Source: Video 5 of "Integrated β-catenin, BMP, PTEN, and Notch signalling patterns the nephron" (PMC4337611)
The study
The authors culture whole embryonic mouse kidneys, alter signalling pathways with small molecules or mutations, and examine how the segments along the proximal-distal axis of the nephron form.

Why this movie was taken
It follows a proximal-segment marker live while β-catenin signalling is altered. Kidneys are Wt1+/GFP, dissected at E12.5 and cultured on membranes. GFP (green) reports Wt1 expression: it labels nephron progenitor cells and pre-tubular aggregates at lower intensity and the proximal nephron cells, with maturing podocytes in glomeruli recognisable as bright, concentrated signal. Three columns: A, control; B, 2 µM IWR1 (tankyrase inhibitor, used to lower β-catenin signalling); C, 1.5 µM CHIR (CHIR99021, GSK-3β inhibitor, used to raise it). Top row: GFP over brightfield; bottom row: the same fields, GFP only. Live imaging used a 4× objective. The printed clock runs from 0 to 4000 min over 201 frames (about 20 min per frame). Scale bar 250 µm.

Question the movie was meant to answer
Does changing β-catenin signalling affect the pattern, timing or amount of Wt1-GFP signal in the growing kidney, and if so how?

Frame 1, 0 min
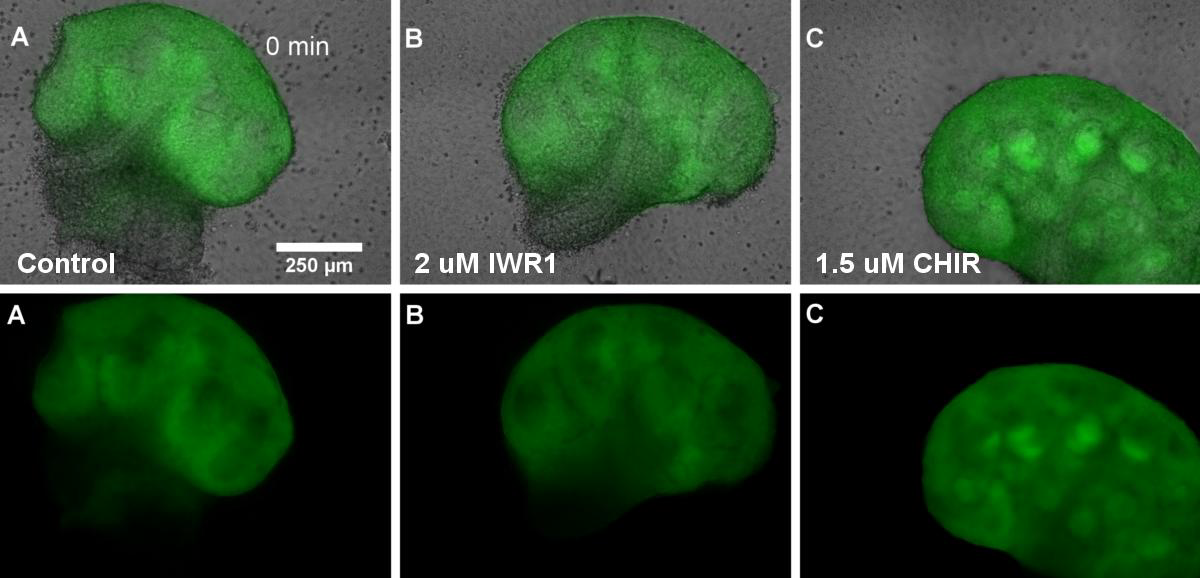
Each explanted kidney is a branching ureteric bud surrounded by mesenchyme. Bud tips send Wnt9b to the nephron progenitors capping them; in other work this raises β-catenin activity, and some progenitors aggregate, epithelialise and become renal vesicles, then comma- and S-shaped bodies. Along that nephron axis, β-catenin activity is thought to be graded, low proximally where podocytes form. Wt1 follows this path, modest in progenitors and aggregates and high in future podocytes, so the GFP reports both where the progenitors are and when proximal identity appears. IWR1 stabilises Axin and so promotes β-catenin destruction; CHIR blocks GSK-3β and spares β-catenin. The test is whether either shifts proximal differentiation.

At the start, the control and IWR1 kidneys are mostly at the progenitor stage: GFP is low and broad through the mesenchyme, with darker zones that probably mark Wt1-negative ureteric bud branches, and it fades in the stalk-like tissue around the ureter. The kidney assigned to CHIR already carries several compact, brighter Wt1 foci, probably aggregates or early nephrons. At time zero this more likely reflects a slightly older or differently oriented explant than a drug response, so each kidney is best judged against its own starting state. None yet shows the intense, concentrated signal of maturing podocytes.

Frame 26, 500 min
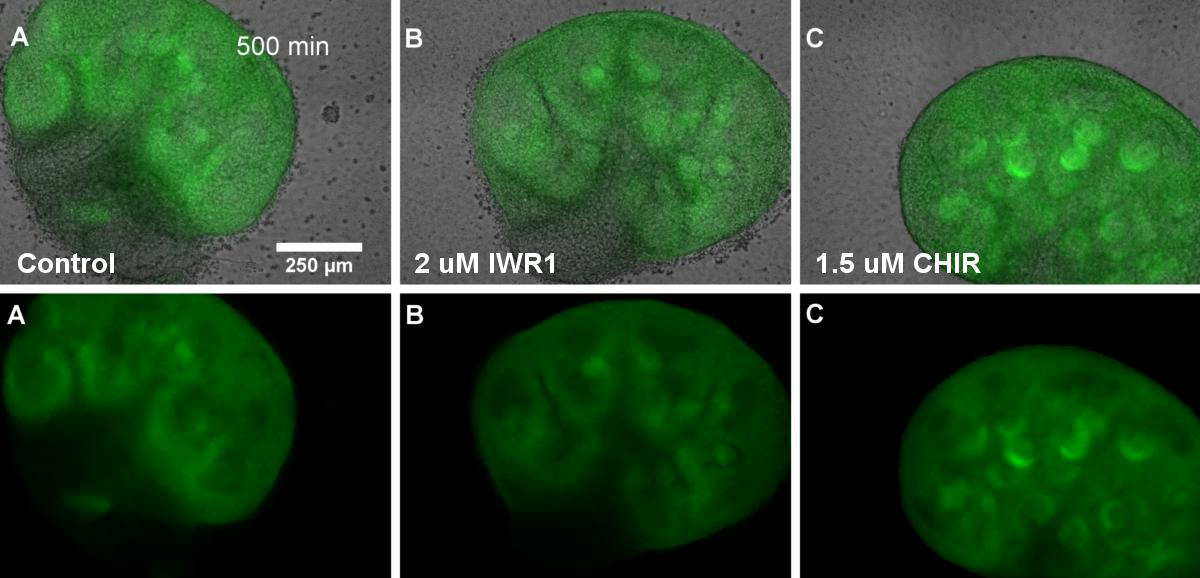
Nephron formation has begun in all three kidneys, as Wt1 resolves from a broad haze into discrete structures. In the control, Wt1-high cells form bands and partial rings around dark zones, probably cap mesenchyme around bud branches, with small foci emerging inside. With IWR1, rounded foci sharpen beside the central cleft and multiply on one flank, mostly after about 240 min. They are probably pre-tubular aggregates or renal vesicles, so this dose has not blocked nephron initiation.

In the CHIR kidney, the compact foci become crescents, beginning by 80 min and brightening later. This fits Wt1 becoming restricted to the proximal end of polarising vesicles or comma-shaped bodies. Thus CHIR has not yet prevented proximal Wt1 expression, although these nephrons had a head start and may already have been committed.

The explants also broaden, through growth and probably flattening on the membrane. A small Wt1 patch condensing in the control's stalk tissue is probably not a nephron.

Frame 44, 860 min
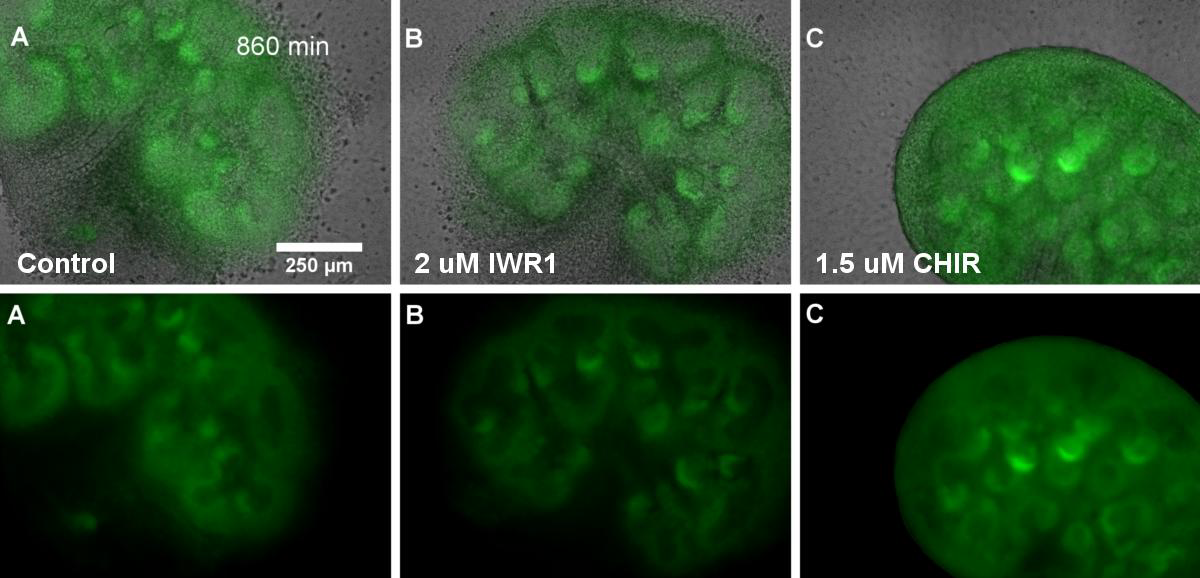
The nephrons in the control and IWR1 kidneys are now polarising, a step the CHIR kidney showed earlier. With IWR1, the two foci flanking the central cleft change from round spots to crescents by about 740 min, and the cluster on one flank sharpens into arcs. Wt1 is probably becoming restricted to the future proximal pole as vesicles turn into comma-shaped bodies. In the control, inner foci brighten and some curve, most clearly from about 740-800 min. Lowering β-catenin signalling has therefore not visibly delayed proximal patterning.

In the CHIR kidney, the existing crescents persist and two stand out more from their surroundings, partly because the haze around them thins. The outer zone stays diffuse, with no clear new foci. This could be an early sign of slowed initiation, or haze from thicker tissue. Cells spread outward from the other two explants from about 620-740 min, thinning them, while the CHIR kidney keeps a smooth, compact edge. It has still grown, by at least a quarter in visible area since the start, so it is expanding as an intact mass rather than failing to grow.

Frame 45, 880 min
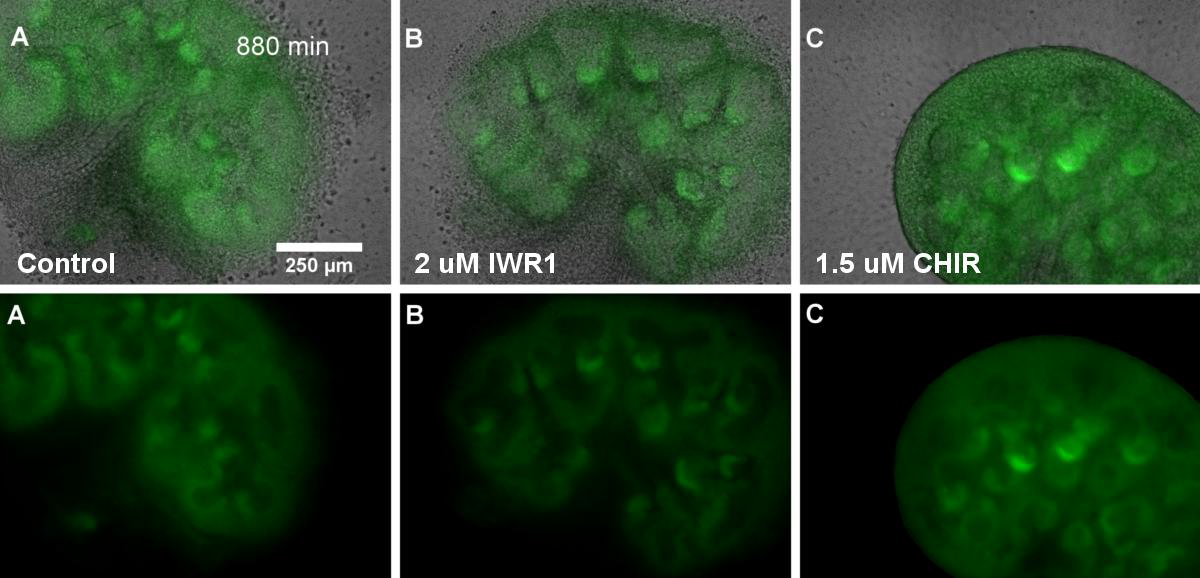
No kidney visibly changes its Wt1 pattern over these 20 minutes. The two strongest crescents in the CHIR kidney, the pair flanking the central cleft with IWR1, and the control's small inner foci all keep their shape and place. Total GFP does fall, by about one sixth in all three kidneys together. A drop shared by untreated and oppositely treated kidneys, and too quick for long-lived GFP, reflects illumination or exposure rather than Wt1. Proximal patterning depends on new transcription, cell rearrangement and epithelial folding, and here it has taken hours, so a single interval is too short to show a drug effect. The steadiness of the pattern does suggest that the crescents are lasting domains of Wt1-expressing cells within nephrons.

The CHIR kidney's outer zone remains diffuse with no new foci, which leaves slowed initiation possible but untested. Its persistent crescents are also weak evidence that Wt1 is still being transcribed, because GFP could outlast a fall in promoter activity. Whether these crescents grow and intensify toward glomeruli will be more telling.

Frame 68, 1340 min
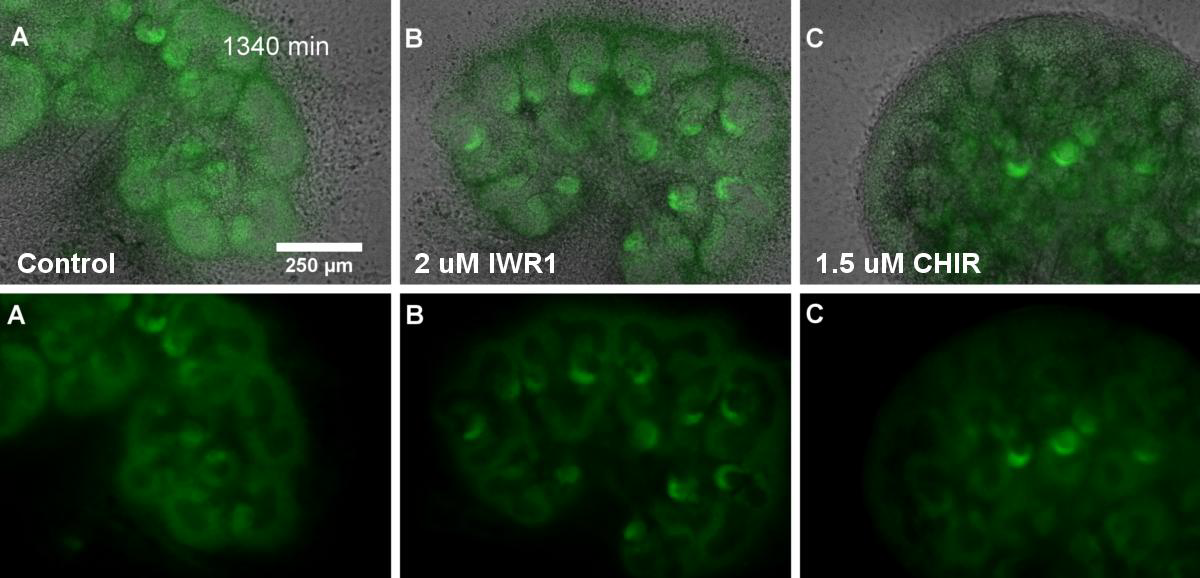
The treatments now diverge: proximal Wt1 domains strengthen with IWR1 but hardly expand with CHIR. In the IWR1 kidney, the crescents by the central cleft and on both flanks brighten steadily, and more rounded nephrons acquire a Wt1-high pole. This fits continued podocyte commitment when β-catenin signalling is lowered. The control follows more patchily, with its brightest crescents near the cleft and a small ring deeper in one lobe. In both, Wt1-positive cap mesenchyme sharply outlines the bud branches, so progenitors remain.

In the CHIR kidney, the two strongest crescents persist. A weaker domain that overlapped the middle one separates as a small neighbouring nephron, while the third crescent shrinks and weaker flank foci fade. The outer haze falls to well under half. Its edge softens and spreads from about 1120-1180 min, so flattening probably explains some of the dimming. Yet the newly visible rounded outer structures carry little Wt1 and no clear crescents, suggesting that raised β-catenin restrains new proximal differentiation or lowers progenitor Wt1. Nephron initiation may still continue: in the same study's Six2-lineage movie, CHIR-treated progenitors form peripheral clusters while losing Six2 reporter.

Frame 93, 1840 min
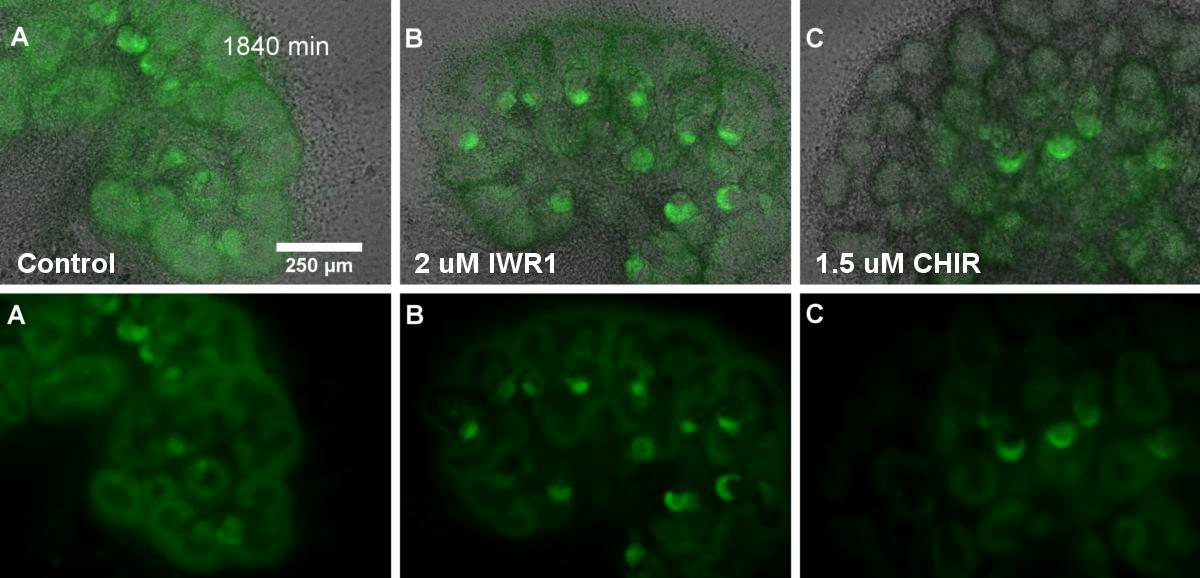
Existing nephrons keep maturing in all three kidneys, but under CHIR the outer zone is losing its Wt1-positive progenitor pattern. In the IWR1 kidney, many proximal crescents compact into short, bright caps, while a large one on the far flank stays open. This probably reflects podocyte precursors gathering as S-shaped bodies form. Control crescents near the cleft also brighten and thicken, though they are fewer, and the deep ring persists. Wt1-positive caps still outline the bud branches in both, more faintly with IWR1.

The CHIR explant spreads, and from about 1500-1600 min its edge resolves into separate rounded bodies with barely detectable Wt1, while deeper bodies keep faint Wt1 outlines. The peripheral bodies are probably nephron-lineage aggregates without proximal identity: in the same study's Six2-lineage movie, CHIR produces similar free bodies that carry the lineage label, and the Six2 reporter is lost. Initiation may therefore be continuing while progenitor renewal and proximal patterning fail. The committed nephrons differ: the two main crescents persist, the small neighbour of the middle one becomes an elongated domain, and the third stays small. Their lasting GFP shows that established proximal cells remain, not that their Wt1 is still active.

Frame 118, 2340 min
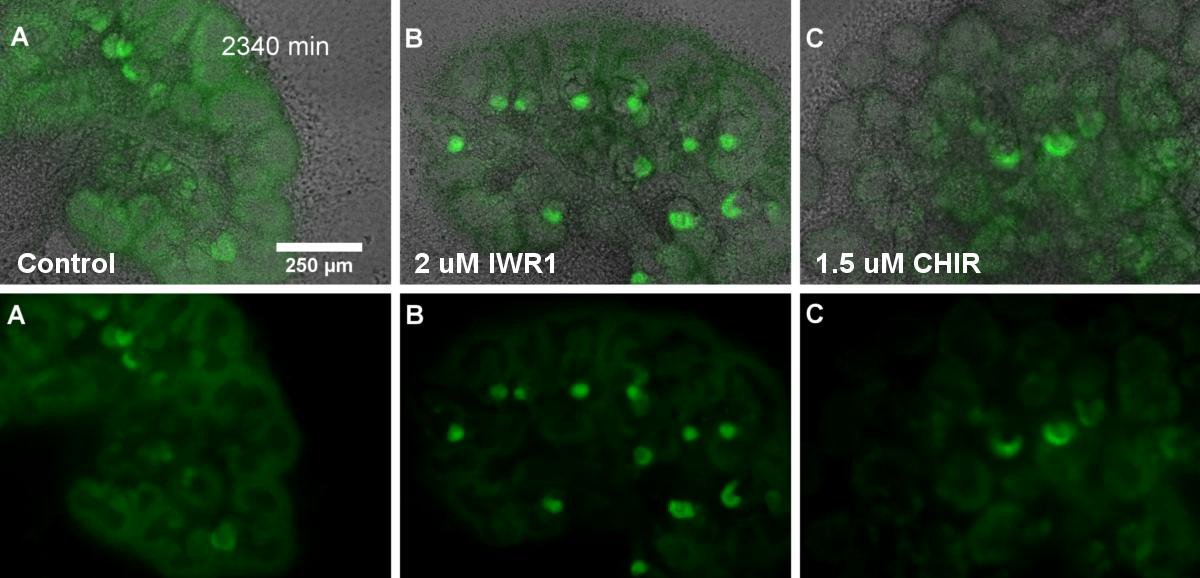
The proximal nephron cells under IWR1 are now gathering into compact clusters, probably podocyte precursors assembling into early glomeruli as S-shaped bodies mature. A crescent on the flank opposite the large open one rounds up by about 2000 min and others become short, dense spots over the following hours, while the large crescent stays open. Packing could brighten GFP without more Wt1 transcription. The number of distinct foci holds near fourteen, so this interval shows maturation rather than recruitment. The Wt1-positive caps fade, although the control's do not dim under the same changes in illumination; bleaching alone is therefore an unlikely cause, and fewer progenitors or lower progenitor Wt1 is more plausible.

The control follows less evenly: its foci near the cleft become denser, one near the lobe margin persists, and caps still surround the bud branches.

Under CHIR, the two main Wt1 domains remain crescents, with the middle one thickening. Its neighbour opens into a thin U, and the third, on the flank, turns diffuse. Although older at the start, these nephrons have not formed the dense clusters seen with IWR1, so raised β-catenin may slow glomerular maturation too. The peripheral bodies spread without gaining Wt1-high poles.

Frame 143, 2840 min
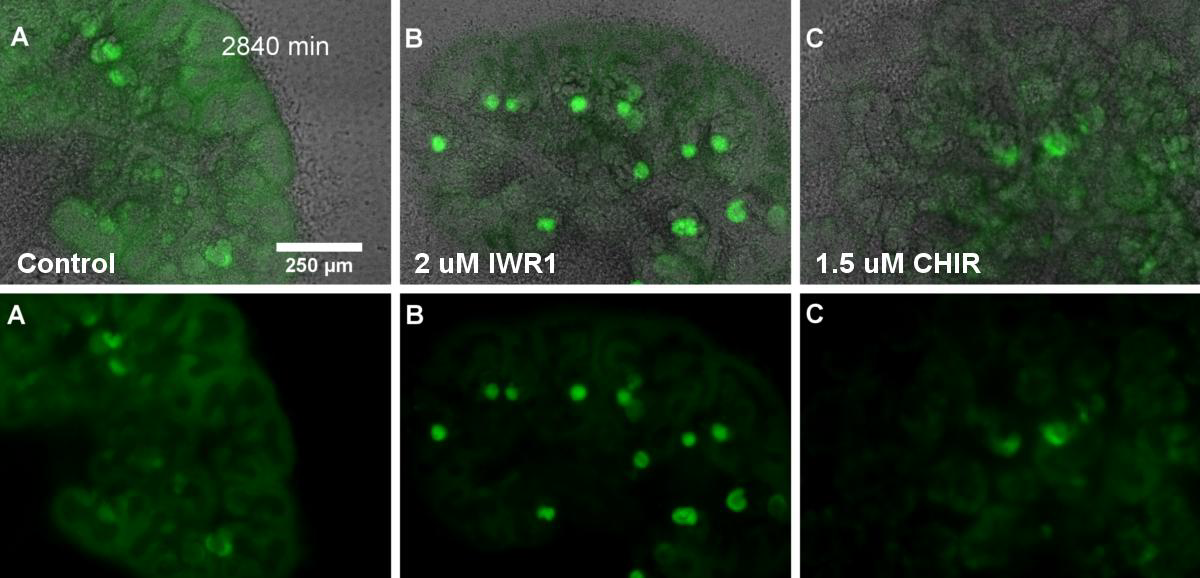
Proximal Wt1 domains are consolidating with IWR1, while the CHIR nephrons take different paths. In the IWR1 kidney, the last large open crescent rounds into a nearly closed C while the other clusters stay dense and brighten, as expected if podocyte precursors are packing into early glomeruli. A faint patch near the far flank, already present earlier, resolves into a small curved domain, and another weak ring forms in the lobe below the two-lobed cluster; both are probably later nephrons. In the control, the marginal Wt1 focus brightens into a cup and caps still surround the bud branches, but the deep ring fades to a small focus.

Under CHIR, the middle main domain fills from a crescent into a dense, round focus about 50 µm across, so raised β-catenin has not stopped every established nephron from compacting its proximal cells. The other main crescent dims and loses its crisp outline, the thin U beside the middle domain collapses to a streak and specks, and the third stays diffuse. Local loss of long-lived GFP may involve cell dispersal or death as well as lower Wt1 transcription. The peripheral bodies blur from about 2500-2680 min and gain no Wt1-high poles, perhaps because they change shape or leave focus.

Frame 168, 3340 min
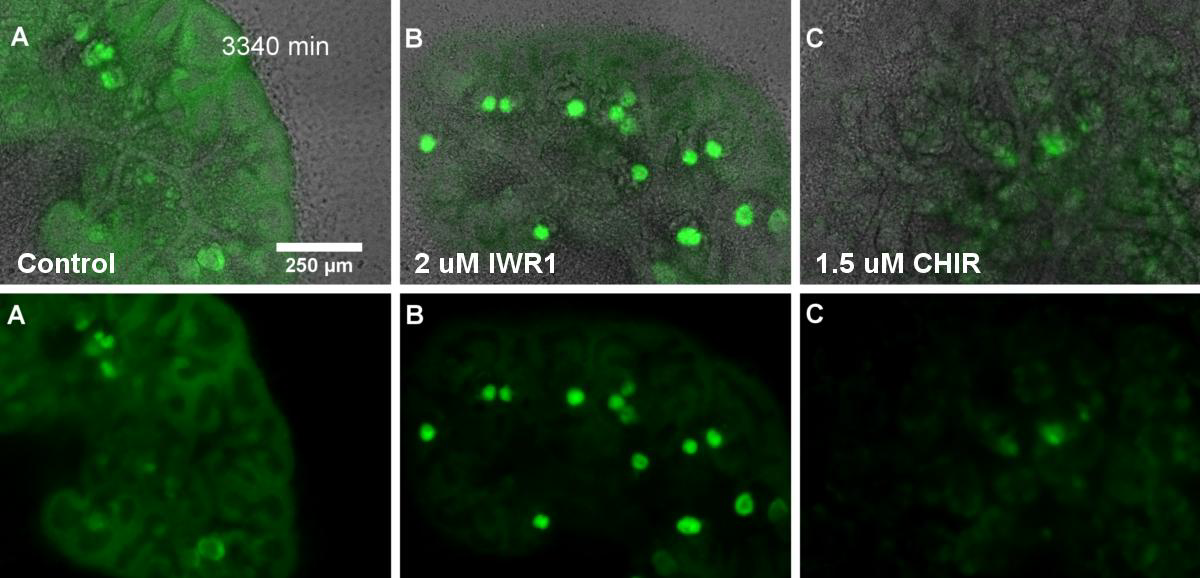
The proximal nephron cells under IWR1 keep packing into glomerulus-like clusters. The last open C near the far flank closes and fills into a solid round by about 3080-3200 min, the two-lobed cluster becomes more solid, and the others brighten further. The weak domains at the far flank and in the lobe below persist and become more compact, which supports later nephrons maturing over a passing focus change. Two fainter domains beside the bright cluster by the cleft become separate from it, so not all nephrons are at the same stage.

Control nephrons advance too, as the marginal Wt1 cup becomes a ring, probably podocyte precursors curving around a forming glomerulus. Its Wt1-positive caps remain clearer than with IWR1, consistent with a larger remaining progenitor pool.

Under CHIR, the middle Wt1 domain holds its compact form and brightness, while the other main domain dims by about a quarter and loses its crescent form. Specks remain beside the middle one, and no replacements appear. Rounded bodies and branch-like tissue remain outlined, so the explant is not simply collapsing. The unequal fates suggest that a nephron's stage when β-catenin rose may decide whether its proximal cells hold together, although local cell death cannot be excluded.

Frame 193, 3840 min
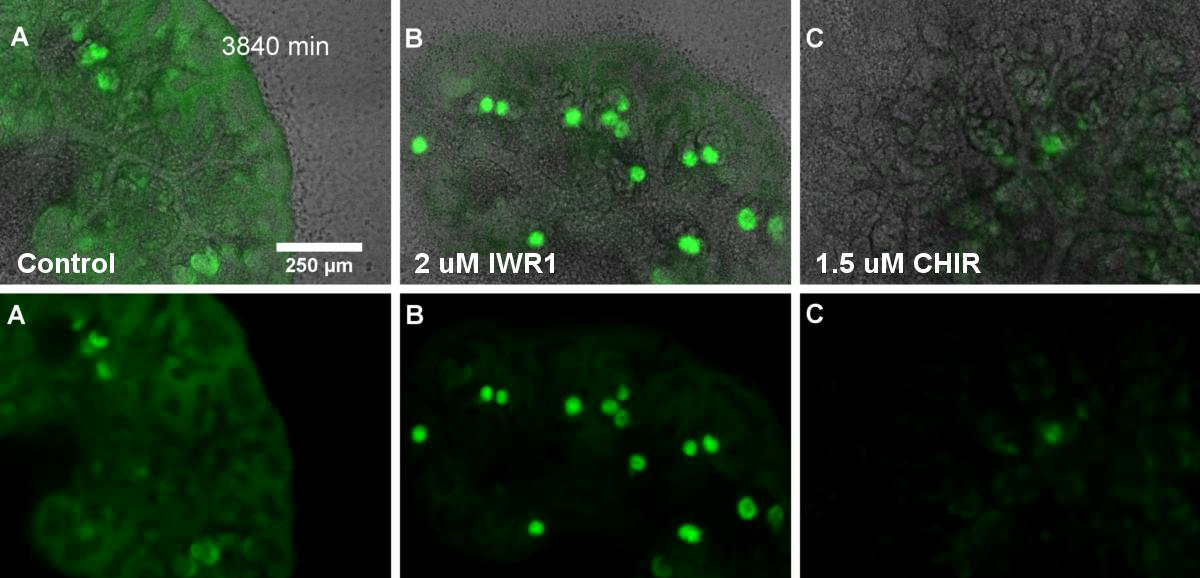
The proximal nephron cells under IWR1 have largely finished packing, and the kidney is now mostly holding the glomerulus-like clusters it made. The last cluster to close stays a solid round, and cluster GFP rises until about 3600 min, then levels off near the top of the display range, where further increases would not show. The fainter domains beside the cleft brighten as a trio of compact foci, so later nephrons are catching up. Wt1-positive caps are very faint, but their slight further dimming is matched in the control and includes a shared brightness step near 3720 min, so it is not evidence of more progenitor loss.

Control progenitors still form a Wt1-positive mesh around the bud branches. The foci near the cleft become more compact, and a second small focus becomes visible beside the marginal ring, possibly a neighbouring nephron.

Under CHIR, the middle domain remains a compact focus about 50 µm across, while the other main one nearly fades out. GFP across that panel drops by about two fifths between 3820 and 3840 min, too fast for loss of long-lived GFP, so that step is probably optical. Branch-like and rounded tissue remains well outlined, arguing against general collapse.

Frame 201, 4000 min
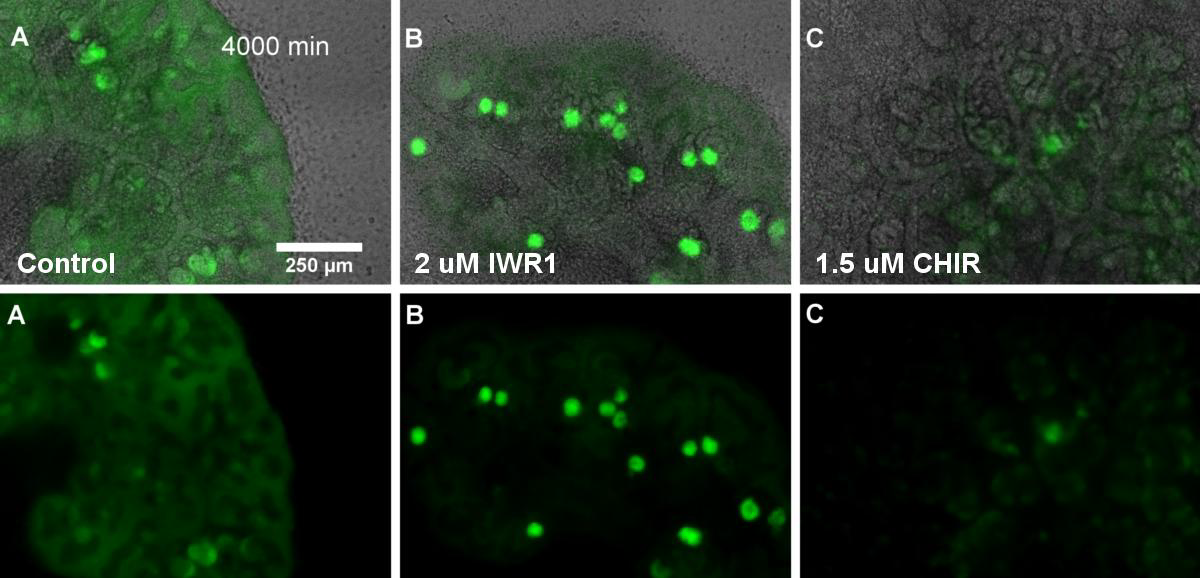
The proximal nephron cells have reached a near-steady state, with no clear change in Wt1 pattern over these last 160 minutes. Under IWR1, more than a dozen compact, glomerulus-like clusters persist, including the trio beside the cleft, while the caps stay very faint. The control keeps fewer clusters in view within a Wt1-positive progenitor mesh. Under CHIR, one compact focus, a neighbouring speck and a faint streak remain among well-outlined rounded bodies and branches. Part of the dimmed background returns, as expected for an optical change, but no lost proximal domain recovers.

Across the movie, lowering β-catenin signalling allowed abundant proximal differentiation, perhaps at the expense of progenitors. Raising it was followed by loss of Wt1-positive caps, no lasting new proximal domains, and failure of all but one of the followed early domains to become or remain compact. This fits proximal fate generally needing low β-catenin activity, while the surviving cluster suggests that sufficiently advanced cells can tolerate the drug. In mice, stabilised β-catenin in nascent nephrons also leaves kidneys without glomeruli, although there it blocks proper formation of every segment (PMC6828815). With one kidney per condition and different starting stages, cluster number and timing cannot be attributed firmly to the drugs.

